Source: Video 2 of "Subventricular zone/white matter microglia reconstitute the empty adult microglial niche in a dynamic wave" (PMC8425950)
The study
The authors feed adult mice a CSF1R inhibitor (PLX3397, 600 ppm in chow, 14 days) to deplete microglia, then withdraw it and study the myeloid cells found in the brain during recovery, including how they compare with ordinary microglia.

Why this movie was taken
It is part of the functional tests, comparing the response to focal injury in treated and control mice. This is a treated mouse after 35 days of recovery; Video 1 is the control. Mice are Cx3cr1-GFP/+ Ccr2-RFP/+, imaged live in the cortex by two-photon microscopy through a cranial window, 200–260 µm below the meninges. The single greyscale panel is presumably the GFP channel, marking Cx3cr1-expressing myeloid cells. Injury was a brief laser line scan (1–5 s per the caption). Each frame represents 30 s, over 62 min; many file frames are repeats. No clock, scale bar or mark of the injury site is visible in the supplied frames. Whether it shows one plane or a projection, and whether the first frame precedes ablation, is not stated.

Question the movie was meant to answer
How, if at all, do GFP-positive myeloid cells in a recovered brain respond to focal laser damage over about an hour?

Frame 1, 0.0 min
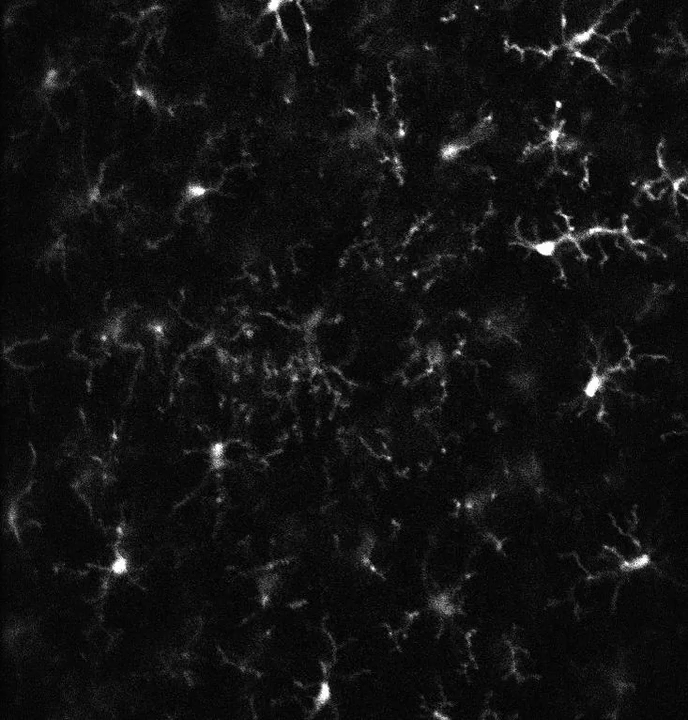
The cortex here holds a population of Cx3cr1-expressing myeloid cells that has refilled the tissue after CSF1R blockade, which removes the survival signal microglia depend on. In an undisturbed brain, microglia keep their somata spaced apart and constantly extend and retract fine processes to survey the tissue. When cells are damaged, leaked ATP and its product ADP act on P2Y12 receptors, and nearby processes converge on the injury within tens of minutes, usually while somata stay put. The laser lesion tests whether the cells of a recovered brain still have that sensing and motility. Refilling cells could descend from surviving microglia or from blood monocytes, and GFP alone cannot separate the two.

At this point the cells look distributed and surveillant. GFP-filled somata sit apart from one another, many bearing branched processes, though some have only a few short or sparse ones. Between them, toward the middle of the field, lie dimmer, fine arbors and process fragments, probably belonging to cells partly outside the focal plane. Some branches end in small swellings, but the processes do not point to a common target and no cells are clustered. So no response is evident yet, whether the laser has not fired or has only just done so.

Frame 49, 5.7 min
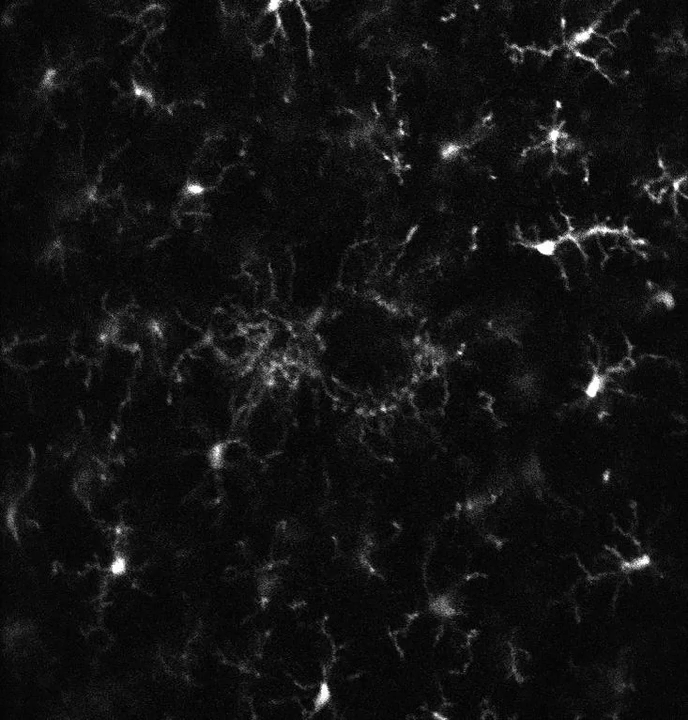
The GFP-positive cells near the middle of the field are now mounting a directed injury response. By about 2 min their tips line up as two rings facing inward, a small one and a larger one beside it, each around a process-poor centre. The small ring closes first: its centre fills between about 3.5 and 5.5 min, and its tips mass into a dense tangle. The larger ring is also shrinking, its radius down by roughly a quarter between 2 and 5 min, mostly as processes advance from above and below. Random surveillance would not align neighbouring arbors like this, so the cells are probably reading local gradients such as ATP/ADP and rebuilding actin at the tips facing them.

One cell just outside the tangle shows the polarisation: its soma stays put while strands running from it into the tangle strengthen, and its far-side processes are fading. More distant cells keep largely unchanged arbors, so the signal is still local.

The larger dark zone is probably damaged tissue being walled off. A process-poor gap was there at the start, but a ring that closes on it does not suit a vessel wall. The tangle may mark a second focus or another part of the scanned line. The early onset suggests the laser fired around or before the first frame.

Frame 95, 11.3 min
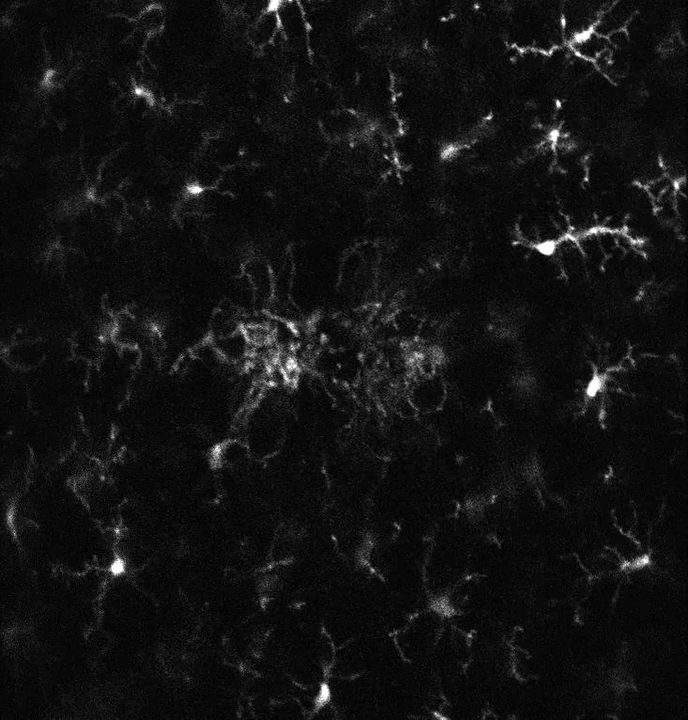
The processes ringing the dark zone now close it, the containment step of the response. The ring keeps tightening at a fairly even pace, its radius about half the 2 min value by 8 min, so this is one continuous advance and not a wait followed by a push. Tips from above and below travel farthest; the side away from the tangle started nearest and moves least. They reach the middle at about 9 to 10 min, and by 11.3 min a loose mesh fills most of the zone, leaving a small gap beside the tangle. This closure favours damaged tissue over a vessel, perhaps with the signal source near its centre.

The tangle has grown brighter and coarser, probably because more GFP-filled cytoplasm has been delivered there and tips have packed together or swollen. The cells seem to pay for this partly by redistributing existing arbor: bright process segments outside the ring shorten and fade as it closes. The soma beside the tangle stays in place but becomes a crescent by about 8 min, a stout process curving away from it, while its thin rear processes nearly vanish. Distant cells keep their arbors, so this remains local process movement rather than cell migration.

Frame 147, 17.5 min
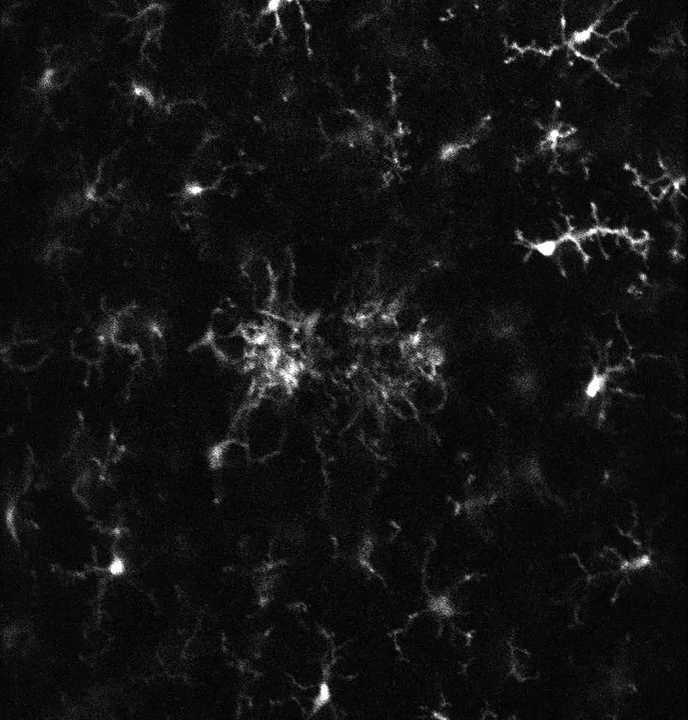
The responding cells are now thickening their barrier after closing it. Within the damaged zone the mesh gathers into brighter clumps along the upper rim and the side far from the tangle, and the interior keeps filling too: signal near its centre rises by about a fifth and process covers more of it, although individual openings shift. The closure of 11.3 min therefore holds while its threads rearrange. The tips may be anchoring on or packing around damaged material.

The tangle also grows denser and brighter. Distant somata keep similar brightness while the linked soma has lost about a fifth of its own since the start, so delivery of GFP-filled cytoplasm into the processes is more likely than a general signal change, though a small change of depth could also dim that soma.

Recruitment continues: processes along the lower rim lengthen and align roughly radially, and a long, thin process farther below extends toward the lesion, most of its advance coming before about 15 min. Meanwhile an outward branch beside the tangle shortens and an arched process above the zone fades, consistent with continued arbor redistribution. Somata still hold position, so the response remains process-based.

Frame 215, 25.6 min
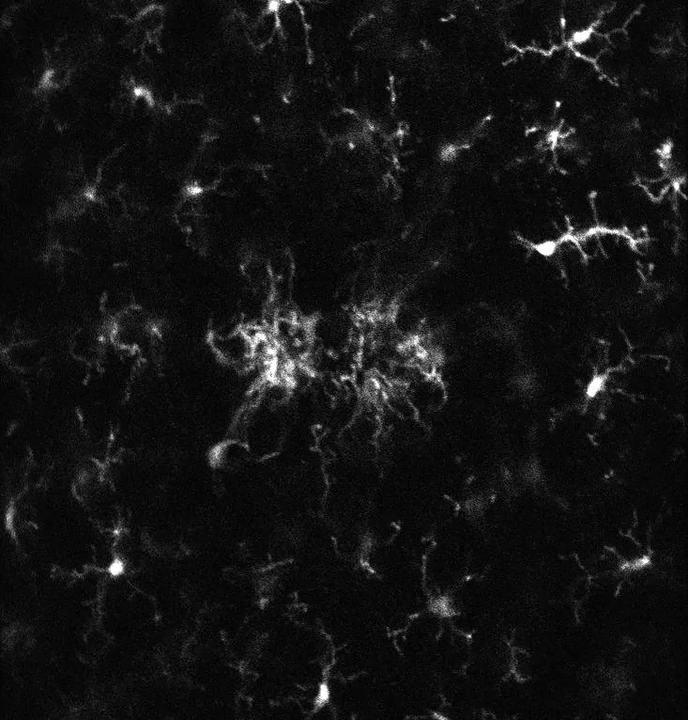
The responding cells are now building coarser structure within the damaged zone while still drawing in reach from farther away. From about 20 min, separate process fragments near the tangle-facing edge join into a beaded strand linking the upper and lower rims, and by 25.6 min it is thick and bright. Lower-rim processes also gather into stouter radial bundles, and by 25.6 min some bend into a small, round loop. Tips probably adhere to one another or to debris, then thicken as cytoplasm flows in. A process-poor gap still separates this strand from the tangle, so the two accumulations have not merged.

The tangle now brightens little, by about a tenth, while the damaged zone gains far more, so the cells' investment has shifted to the zone that closed later. The tangle shows dark, rounded pockets along its gap-facing edge. These could be engulfed or encircled material, but GFP alone cannot show phagocytosis.

The outward branch beside the tangle has withdrawn, and the linked soma stays a crescent in place as its last rear process fades. Beyond the lesion, a cell above the tangle extends a curved process, faint strands reach the upper rim from farther out, and the long process below forks at its tip but pauses in its advance. The attractant probably still acts there, less strongly than at first.

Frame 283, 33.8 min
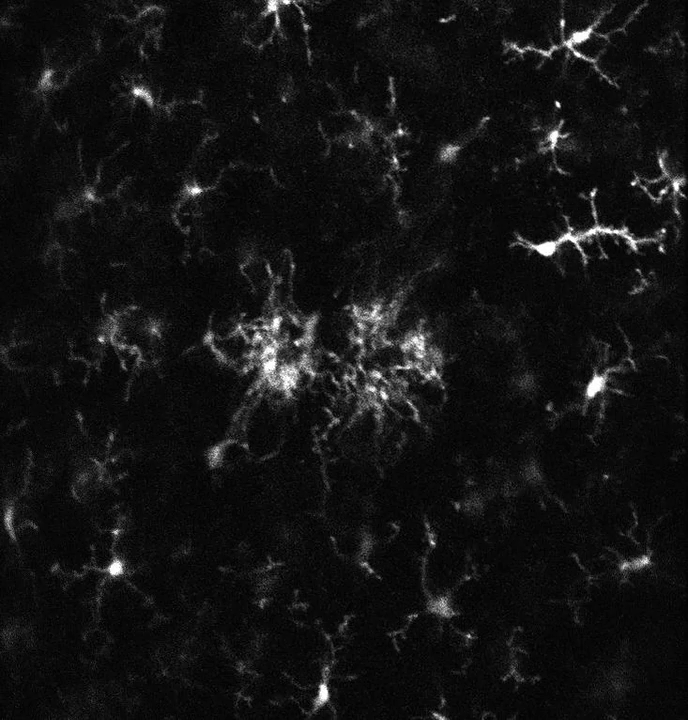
The responding cells are still remodelling the barrier rather than setting it into a fixed wall. The beaded strand across the damaged zone stays continuous until about 28 to 30 min, then loosens, and by 33.8 min its place is taken by a more branched mesh. My idea that tips had adhered stably there now looks too strong. In the lower rim, the round loop has a dim centre and bright edge at about 27 min; the centre then fills, leaving a compact bright knot by 30 min that later loosens. That sequence resembles a process closing around a rounded target, although its contents are unlabelled and coiling alone could look similar.

Short branches now cross the lower part of the gap to the tangle, though its upper part stays open. The long process below, paused earlier, sends a curled side branch up toward this crossing.

Recruitment persists at a distance. A cell above the lesion extends a descending process to about 28 min, then holds a faint, swollen tip there, while a cell well below extends a process upward. An attractant probably still reaches them, although ordinary surveillance could explain either alone. The somata, including the one linked to the tangle, stay in place.

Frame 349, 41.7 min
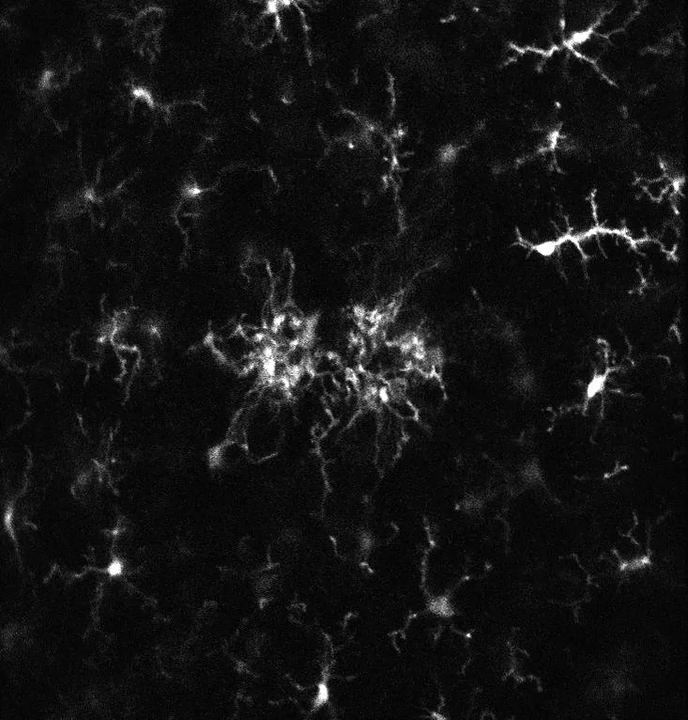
The responding cells are now in a slower phase, holding the lesion with processes already there while reshaping their contacts. The tangle no longer grows as a mass. Its bright lower clump loosens, while from about 36 to 38 min a rounded, dark pocket near its top becomes better defined, rimmed by GFP-filled process and still present at 41.7 min. That persistence fits processes wrapping debris or a damaged cell profile, but the contents are unlabelled, so uptake remains a guess.

Short, curled branches increasingly bridge the lower gap between the tangle and the damaged zone, so the two accumulations are becoming linked there; the upper gap stays open. The lower-rim knot appears around 35 min, loosens, then brightens again, supporting continued shuttling of cytoplasm.

Meanwhile, the strands from the linked soma and those above the tangle thin into separate fibres, perhaps as cytoplasm moves into the tips, though a slight focal shift could contribute. The descending process from above gains little length, and somata stay put, so long-range recruitment is probably waning.

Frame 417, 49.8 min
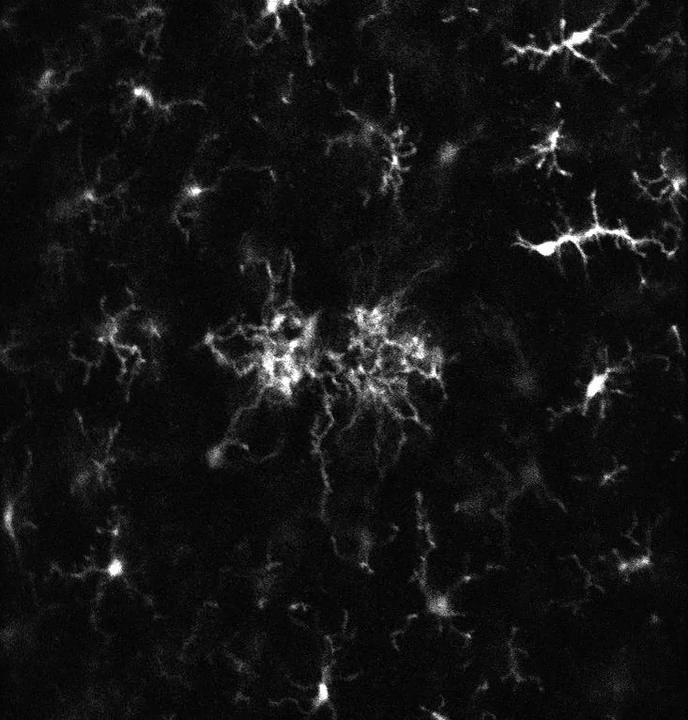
The responding network keeps filling the lesion while reach at its edge turns over. The cell above withdraws the descending process it had aimed at the damaged zone: the process shortens from about 43 min and is a stub by 46 min, and short, curled branches spread around its remaining stalk. A faint process then descends again along much the same path from about 48 min, so this looks more like repeated probing than disengagement. The local attractant may be weaker there, perhaps because tips nearer the lesion degrade ATP, although ordinary process turnover could also explain it. The cell well below, whose upward process had gained no length since about 35 min, lengthens and thickens it from about 47 min, so waning recruitment is not uniform.

Within the damaged zone, branches spread across the hollow visible at 43 min, leaving a finer, more even mesh by 49.8 min, while the lower-rim knot disperses again. Signal at the zone's centre rises by about a fifth while the tangle's stays level, so filling continues mainly here. The tangle's rimmed pocket persists, consistent with sustained wrapping, but no uptake is demonstrated. The linked soma stays in place as its looping strand fades.

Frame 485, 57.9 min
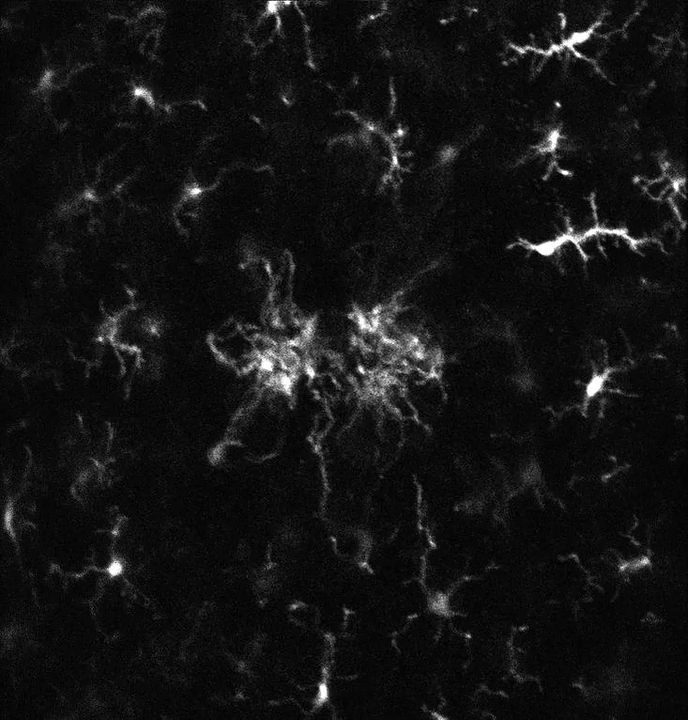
The responding cells now reshape their contacts into rounded loops without adding much more process to the lesion. In the tangle, processes close into a bright-edged loop about as wide as a soma by 51 min, and it stays in the same place through 57.9 min. In the damaged zone, branches spread through the former hollow draw into a second loop, clear by about 54 min. Both could be processes wrapping damaged cells or debris, but their contents are unlabelled, and processes crossing in depth could also look like loops.

The older pocket near the tangle's top keeps its dark centre, while its upper rim dims and splays into fibres from about 55 min. The wrapping there is loosening or opening rather than gone. Total signal in the tangle and the damaged zone stays nearly level, so the cells are exchanging contacts, not withdrawing. A long lower radial process fades back toward the rim.

The cell above holds its regrown descending process until about 55 min, then draws it back by 58 min and loses several curled branches. The cell well below extends its upward process slightly, but the process thins. Distant reach is therefore mostly probing, perhaps because the attractant is weaker. Somata still hold position.

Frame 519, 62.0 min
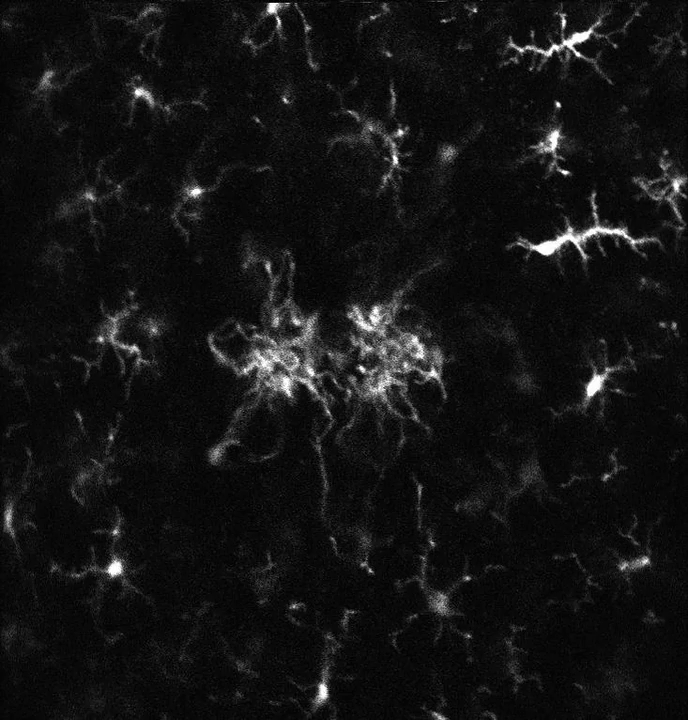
The responding cells end the hour still engaged with the lesion, exchanging contacts without dismantling the barrier. The tangle's bright lower clump becomes more even around its rounded loop, which keeps its place and sharpens; by now it has lasted about 10 min, so it is a stable structure and perhaps a wrapped target, but uptake is not shown. The loop in the damaged zone persists too. Along the tangle's lower edge, short, curled branches give way to a smoother strand that joins the long process running below, probably as slack branches retract or straighten under tension. The process that began its approach in the first quarter hour is now continuous with the lesion.

The cell above faintly extends its process once more from about 60 min, a third round of probing. Somata remain in place, while the linked soma is about half as bright as at the start; transfer of cytoplasm into its processes could explain this, as could a slight change of depth.

Overall, GFP-positive cells in this recovered cortex sense focal damage within minutes and sustain a local, process-based response for an hour. Another group found no significant difference from control microglia in process convergence after 30 days of repopulation [PMC8341987]; whether that holds here needs replicates, and lineage requires other markers.

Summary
Cx3cr1-expressing myeloid cells in this recovered cortex respond to focal damage by redeploying processes while their visible somata stay in place. From other work, damaged cells leak ATP/ADP, and P2Y12 signalling draws microglial processes toward the source; that probably happens here, but it was not measured. At 0 min the arbors share no target. By about 2 min tips line up in two inward-facing rings. The smaller collapses into a dense tangle by about 5.5 min; the larger shrinks steadily around a dark zone, halving its radius between 2 and 8 min, and its tips reach the middle at 9 to 10 min. Some processes outside shorten or fade, and the soma linked to the tangle dims by about half over the hour, suggesting that existing arbor and cytoplasm are redistributed. The tangle stops brightening by about 28 min, but the damaged zone fills until about 50 min as strands and loops form and break. Reach from farther away is mixed, with processes probing, retracting, pausing or still lengthening. At 62 min both accumulations persist, linked along their lower edges, so the barrier is maintained by continual remodelling.

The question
GFP-positive cells in the recovered brain do respond: they converge processes locally within minutes and hold them there for about an hour, without visible soma migration. The movie answers this clearly for one field. The contrast between 0 and 11.3 min shows convergence, 33.8 min shows thickening, and 49.8 and 62.0 min show persistence. The control movie shows the same plan, a pair of closing rings and stationary somata. There the larger ring reaches its middle later, at about 17 min, more surrounding processes align toward it, and its signal is still rising at 62 min. These are differences between two single movies, with the damage unmarked and its size unmatched, so they do not establish a treatment effect. Other work found no significant difference in process convergence after 30 days of repopulation [PMC8341987]. The movie cannot show whether the responders descend from microglia or monocytes, or whether debris is cleared.

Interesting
1. The processes build two accumulations, from two rings, whose upper gap stays open through 62 min. The control shows a similar pair with a gap, which favours two damage foci set by the laser scan over a chance vessel in this field. I am confident of the pair, moderately of the cause. A damage dye, a vessel dye and a recorded laser path would test it.

2. The engaged cells differ in their later reach: the cell above extends and withdraws along the same path three times, while the cell well below extends, pauses from about 35 to 45 min, then lengthens again until about 58 min. Local differences in attractant or cell state could explain this; moderate confidence in the pattern, low in the cause. An extracellular ATP sensor, P2Y12 blockade and lineage labels could test it.

3. Processes repeatedly form loops around rounded profiles: one in the lower rim at about 26 to 28 min that fills into a knot, a pocket in the tangle from about 36 min whose rim later loosens, and two loops from about 51 to 54 min that last to the end. These could be attempts at engulfment; confident of the loops, low confidence in uptake. Volumetric imaging with labelled neurons or debris and a lysosomal reporter would test it.

